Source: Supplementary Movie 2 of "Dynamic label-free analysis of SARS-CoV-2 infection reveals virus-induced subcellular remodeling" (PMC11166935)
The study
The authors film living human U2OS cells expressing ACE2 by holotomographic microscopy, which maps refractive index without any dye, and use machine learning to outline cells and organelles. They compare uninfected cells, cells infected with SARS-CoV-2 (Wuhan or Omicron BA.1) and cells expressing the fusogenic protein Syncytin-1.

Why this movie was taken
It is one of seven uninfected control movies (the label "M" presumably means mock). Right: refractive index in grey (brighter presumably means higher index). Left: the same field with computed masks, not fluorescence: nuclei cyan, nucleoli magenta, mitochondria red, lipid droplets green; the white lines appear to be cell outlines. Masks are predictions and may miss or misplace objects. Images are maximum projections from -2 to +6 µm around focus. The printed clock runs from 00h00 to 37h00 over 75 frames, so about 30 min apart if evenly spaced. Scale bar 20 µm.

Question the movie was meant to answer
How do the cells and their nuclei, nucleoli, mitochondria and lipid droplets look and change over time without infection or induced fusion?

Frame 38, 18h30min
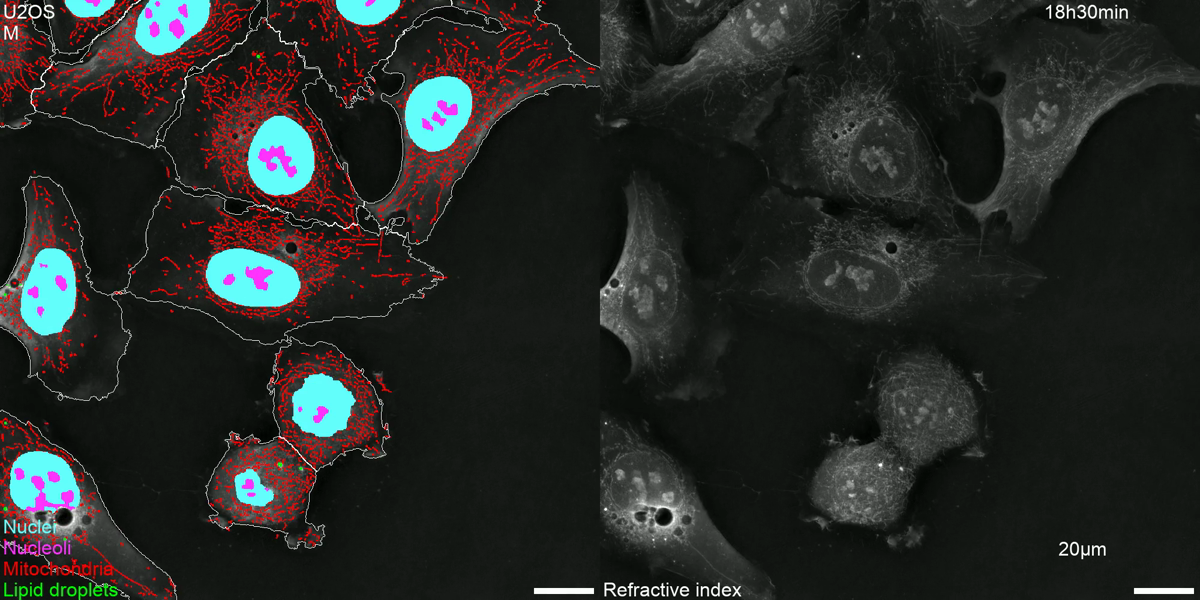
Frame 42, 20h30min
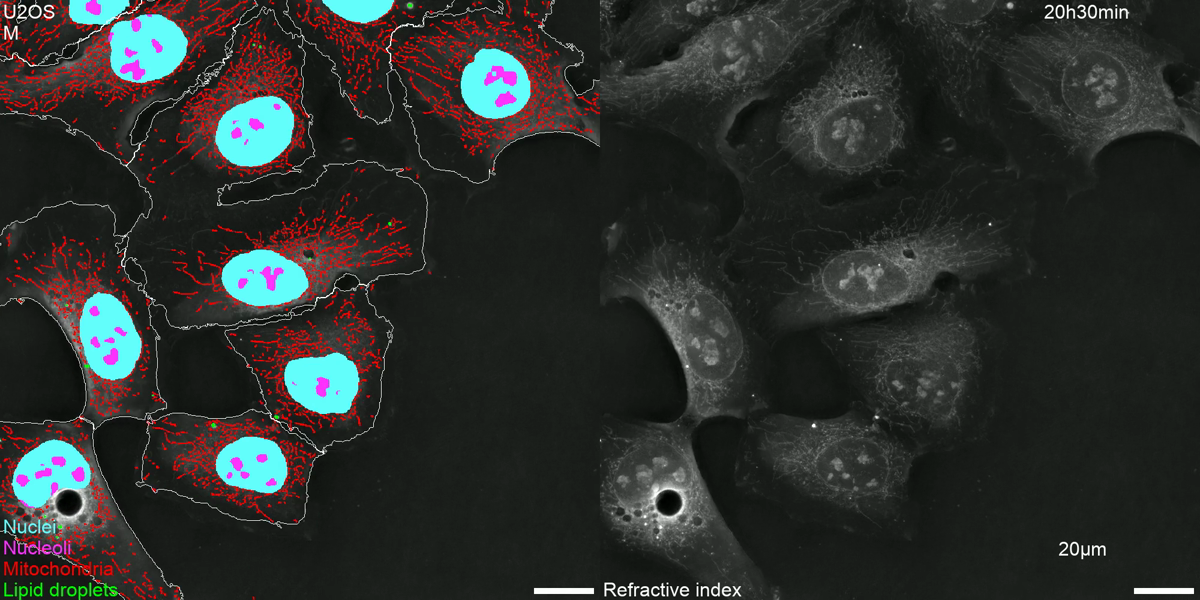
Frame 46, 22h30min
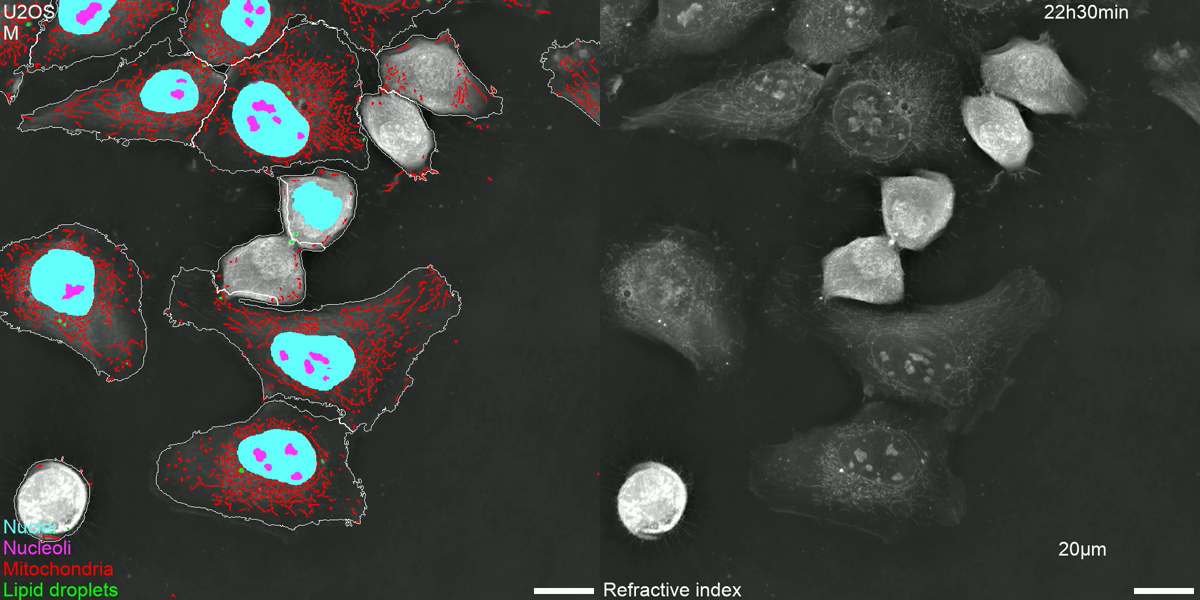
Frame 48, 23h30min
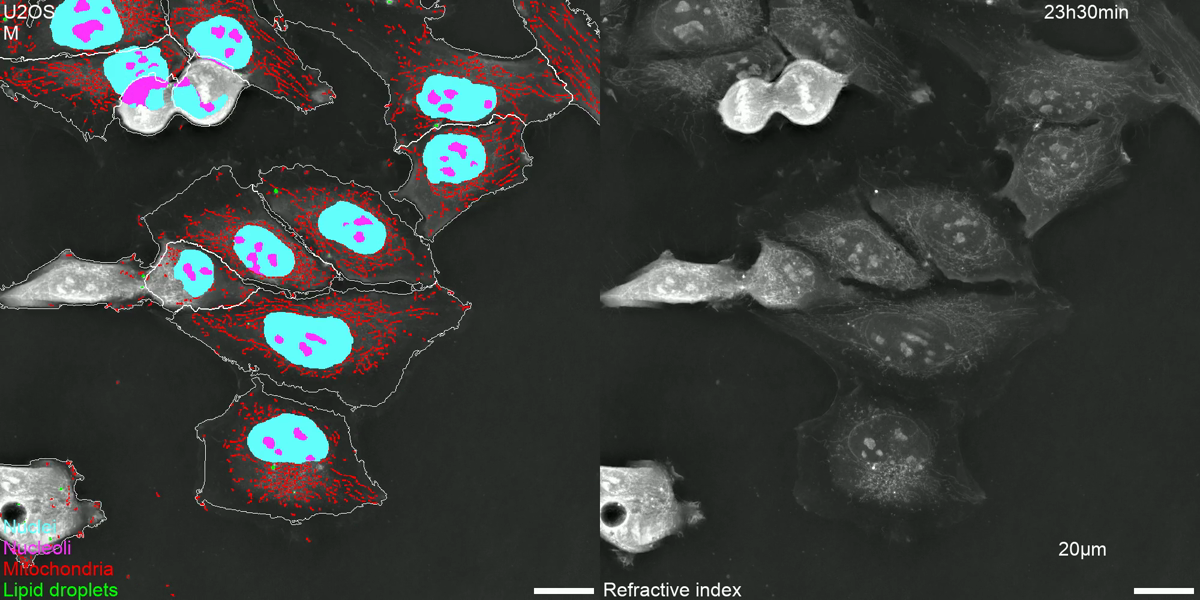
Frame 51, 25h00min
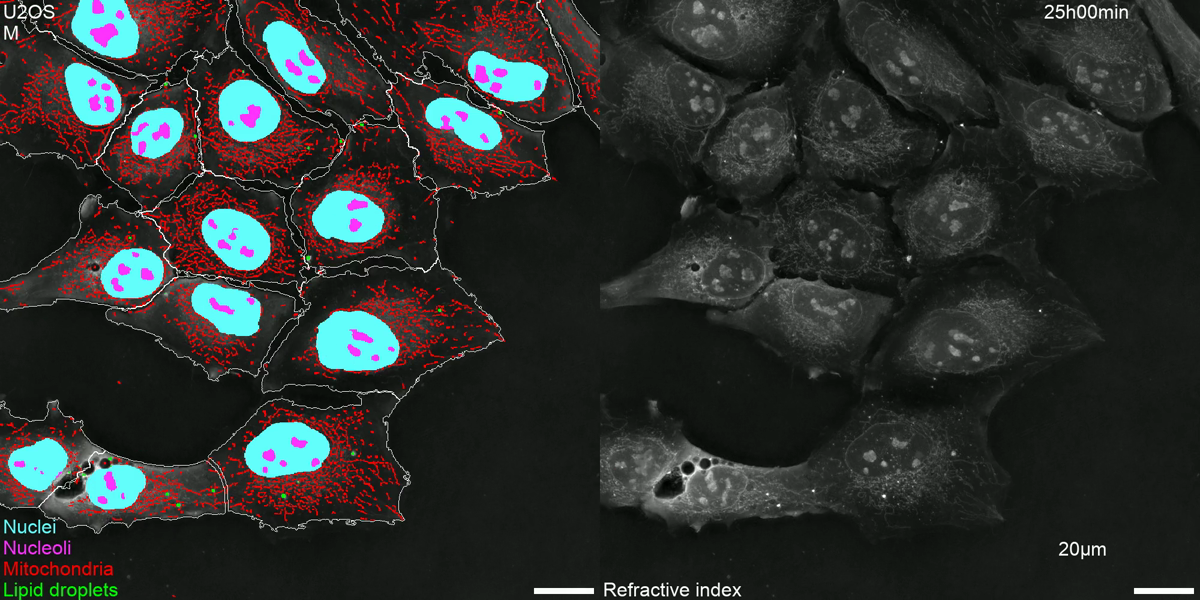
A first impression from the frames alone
Mitoses converge: cells born about 3.5 h apart divide almost together. Seen: six of about ten nuclei visible at 21h00 belong to cells that divide between 22h00 and 23h30. Two of the rest are newborns from 18h00 and the others are at the edge. No clear division follows until 35h00, apart from uncertain edge cells. Ancestry alone would keep birth offsets, but the probable 01h30 sisters divide near 22h00 to 22h30, after 20 to 21 h, while a cell born at 05h00 divides by 23h00, after about 17.5 to 18 h. A 3.5 h birth gap thus shrinks to about 0.5 to 1 h. Inference: a shared time cue (plating, medium or mock treatment), density, or a neighbour effect may add to ancestry. Chance is a serious alternative with so few cells.

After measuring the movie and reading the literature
A burst of divisions explained by kinship
In one uninfected field six of about ten cells divide within two hours, but four of the six are probably two pairs of sisters, and once each family counts once the burst is no more clustered than chance allows; four of five other control movies do not show it.

The test that matters came out against a special timing cue: with each tracked family counted once, the burst is not significant (10 units, P=0.12). The decisive experiment, several fields known to share one dish with shifted medium changes, cannot be done with these files.

What is seen is solid. Between 21.5 and 23.5 h, six of about ten cells round up and split, and segmented nuclei rise from about 10 to 15. Apart from two edge cells, no division follows until about 34.9 h.

The lineage claim holds as probable in two families. The vacuole-bearing mother divides at about 4.9 h and her daughters at about 22.9 h; the presumed daughters of the 1.5 h division split at about 21.75 and 22.25 h. The 3.4 h birth gap shrinks to about 1 h. Crossing cells and one absence from the field leave both links short of proof.

Four of the six cells are thus two probable sister pairs. Sisters in unsynchronised human cells divide close together (correlation 0.85; cycle 19.7 ± 2.6 h), and a 2.5 h difference between two families is ordinary. As independent cells the burst has P=0.006 to 0.010; with two to four sister pairs, 0.027 to 0.057. Those figures lean towards real clustering, but six movies were inspected and no correction is applied.

Other fields give a mixed answer. Movie 1, with the same interval and length, has 3 divisions before 20.5 h against 10.1 expected and 8 at 20.5-24.5 h against 2.6, but only one in the narrow window. Movies 3, 5 and 6 have 1, 1 and 0; Movie 4 has 4 against 1.8. None of these four shows the early lull, and Movies 1 and 2 agree only weakly (P=0.09). Pooling Movies 1 and 2 gives P=0.005 to 0.036 depending on kinship, whereas each alone gives 0.12 and 0.09 at the same width. A cue shared by one dish is therefore a lead. That these two fields share a dish is my inference.

Figures 1, 3 and 4, the supplement text searched and the review file do not report division timing. The nearest opened work, on stromal colonies, already reports divisions clustered beyond an uncorrelated model and credits kinship. What is left as new is one more instance, in U2OS cells. My reading: kinship and chance, with the cause untested.

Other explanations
1) A cue shared by one dish, such as slow start after plating or medium change, then rebound (about 17%). The tests it needs, fields known to share a dish and shifted medium-change times, cannot be run here. For: few divisions before 20.5 h in Movies 1 and 2 (3 against 10.1 expected, P=0.01; 3 against 5.0, P=0.26), then 8 and 6 at 20.5-24.5 h against 2.6 and 1.3 (window chosen after seeing the data). Pooled 4 h scan, 14 of 34 events: P=0.005, rising to 0.036 with twelve sister pairs. Against: each field alone gives P=0.12 and 0.09 at 4 h; concordance of the two is weak (24 pairs within 1 h against 14.4, P=0.09), no stronger than Movie 1 with Movie 4 or Movie 4 with Movie 5 (both P=0.08); Movies 3-6 show no lull before 20.5 h (7, 9, 7, 7 against 7.3, 6.7, 5.1, 4.6). One dish for Movies 1 and 2 is inferred from matching interval and length.
2) Neighbour signalling or density (about 4%). Dividing cells were spread over the field. No test of distance was run.
3) Edge traffic or miscounted events (about 3%). Cells enter and leave, so rates per nucleus are approximate.
4) Repeated or spliced frames (about 1%). The printed clock was even at six sampled frames and each event shows rounding then two daughters.

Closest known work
Nearest: PMC13473582 (opened in part). Bone marrow stromal colonies divide more synchronously than an uncorrelated branching model predicts; the authors conclude that kin correlations of division time must exist. Same: clustered divisions in small groups of kin. Differs: 32 single-cell-founded colonies of primary cells; here one mixed U2OS field.
PMC6303304 (opened in part): unsynchronised leukemia cells, cycle 19.7 ± 2.6 h, sister correlation 0.85 against 0.25 for random pairs. Same: sisters divide close together. Differs: suspension cells in trenches, no burst described in what I read.
PMC6564046 (opened in part): strong sibling correlation of cycle length in NIH3T3; states that proximity and birth time do not affect duration. That speaks against rival 2 in that cell line.
PMC3180452 and PMC10551030 (search results only, not opened): time-lapse method papers.
Left as new: only the instance in this U2OS movie. The loose excess in Movie 1 is a lead.

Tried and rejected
Burst at a common clock time in all mock movies: rejected, Movies 3, 5 and 6 lack it and Movie 4 leans only weakly that way. Branching simulation: gave P(6 or more in 2 h) of 0.13-0.55, i.e. the burst ordinary, but it never gave 3 or fewer early divisions and so fits the field badly; not relied on. Circular-shift concordance, 15 movie pairs: lowest P=0.079. Tightest 2 h cluster in Movie 1 (4 events): ordinary, P=0.84. Poisson P=0.0001 for 21.5-23.5 h: rejected as evidence, since the window was chosen from the burst itself and cells were treated as independent. Bright-object detection alone also finds persistent rounded bodies in Movies 1, 4 and 6, probably dead or arrested, so events were called by eye. Nuclear area did not settle the identity of the 1.5 h sisters.

